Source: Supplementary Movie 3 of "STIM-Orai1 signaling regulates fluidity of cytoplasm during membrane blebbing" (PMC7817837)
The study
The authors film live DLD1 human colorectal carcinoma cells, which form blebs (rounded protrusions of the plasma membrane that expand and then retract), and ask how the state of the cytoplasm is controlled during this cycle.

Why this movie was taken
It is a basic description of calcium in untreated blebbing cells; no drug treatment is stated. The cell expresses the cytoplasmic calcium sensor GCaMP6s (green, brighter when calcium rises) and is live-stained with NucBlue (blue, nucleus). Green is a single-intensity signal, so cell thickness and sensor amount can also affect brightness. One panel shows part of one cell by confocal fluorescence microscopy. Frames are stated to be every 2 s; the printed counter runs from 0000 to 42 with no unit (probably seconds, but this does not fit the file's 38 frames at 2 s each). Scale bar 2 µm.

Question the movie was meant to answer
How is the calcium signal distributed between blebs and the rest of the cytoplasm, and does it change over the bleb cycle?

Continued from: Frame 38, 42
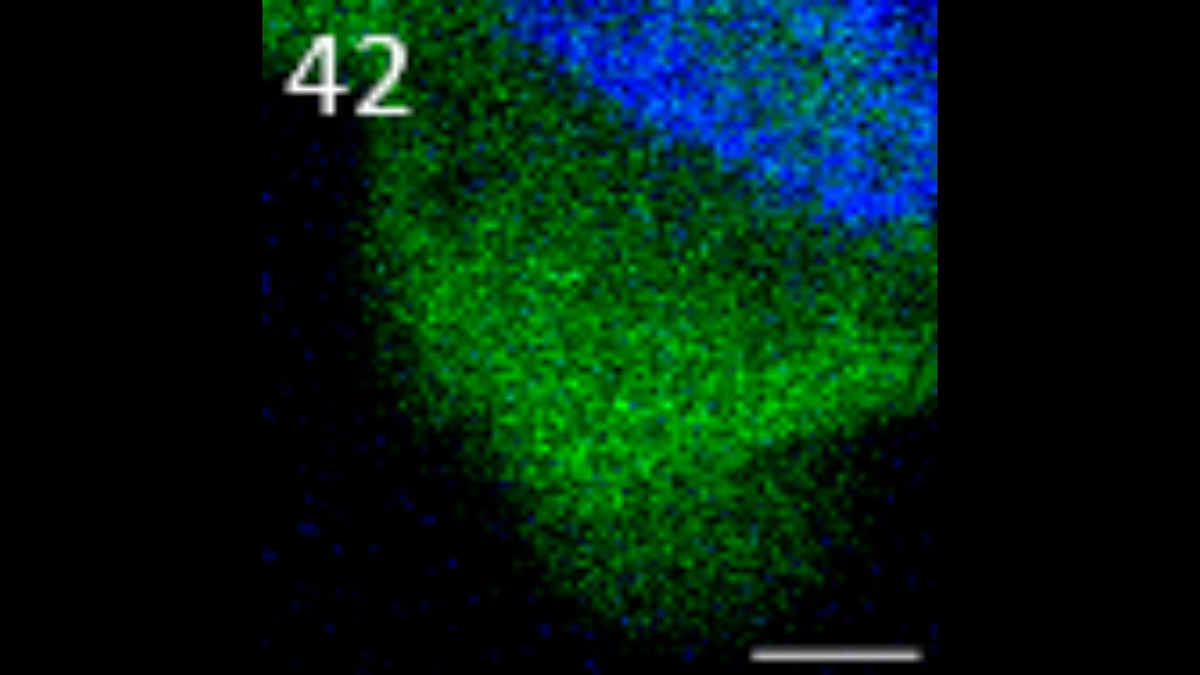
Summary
The cell's contractile actomyosin cortex pressurises the cytosol. Where membrane probably loses cortical support, cytosol inflates a bleb; known work shows that rebuilt cortex later pulls it back. No cortical marker is present here, so these mechanical steps are inferred. Counts have no stated unit.

At 0000–05 the margin smooths, perhaps as a small bleb finishes retracting. A bleb emerges at 06, reaches about 4 µm across by 10, and spreads mainly along one flank to over 6 µm by 18–20. GCaMP6s starts near marginal brightness, roughly doubles by 14–15 and plateaus to about 19, while perinuclear cytoplasm stays dim. It then begins to fall as the tip stalls. By 26 the walls straighten and the base widens. The tip withdraws clearly by 31, and both walls follow by 36. GCaMP6s keeps dimming, most at the tip and rim, and the step at the base blurs. The old bleb shrinks further to 42. From about 37 a marginal band brightens again as the nucleus moves toward it, and a dim, apparently new bulge shows faintly at 40 and clearly at 42.

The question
The movie answers partly. GCaMP6s is unevenly distributed: fairly uniform and bright through most of the expanded bleb, about 2.5 times the perinuclear cytoplasm at 14–20. It also changes over the cycle: the ratio falls to about 2 by 26 and 1.5 by 36, and the decline begins by about 21–22, around when the tip stalls and before clear retraction. Signal over the nucleus stays flat, so bleaching or detection drift is not the cause. This supports higher calcium in the expanding bleb. It cannot prove it, because thickness, focus and organelle exclusion also affect a single-intensity sensor. GFP-Mena, which does not report calcium, also collects in expanding blebs of these cells. Later work comparing GCaMP6s with co-expressed RFP does report a specific calcium elevation and implicates store-operated entry [PMC13083957]. One bleb was followed from birth to partial retraction; the dim bulge at 42 was not. This movie alone cannot identify a calcium source or show that calcium drives either phase.

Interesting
1. The step at the bleb base outlasts fast inflation (20), fades during retraction and sharpens again from 37 to 42. Free calcium should mix across this distance within seconds, so sustained entry, an old cortical barrier or organelle exclusion may maintain it. Confidence: moderate in the pattern, low in the cause. Co-image an inert cytosolic dye and an organelle marker, and photobleach sensor in the bleb to measure exchange.

2. The bleb grows and retracts unevenly, becoming angular by 26–31. Cortex may rebuild at different times around its wall. Confidence: high in the shape, low in the mechanism. Image actin, ezrin and myosin II in three dimensions.

3. The nucleus starts edging outward before the bleb emerges, moves about 0.9 µm by 20, backs away by about 0.4 µm during retraction and returns before the 42 bulge. It may report cytosol flow or contraction. Confidence: low to moderate, since whole-cell movement could contribute. Track the nucleus against substrate markers with and without myosin inhibition.

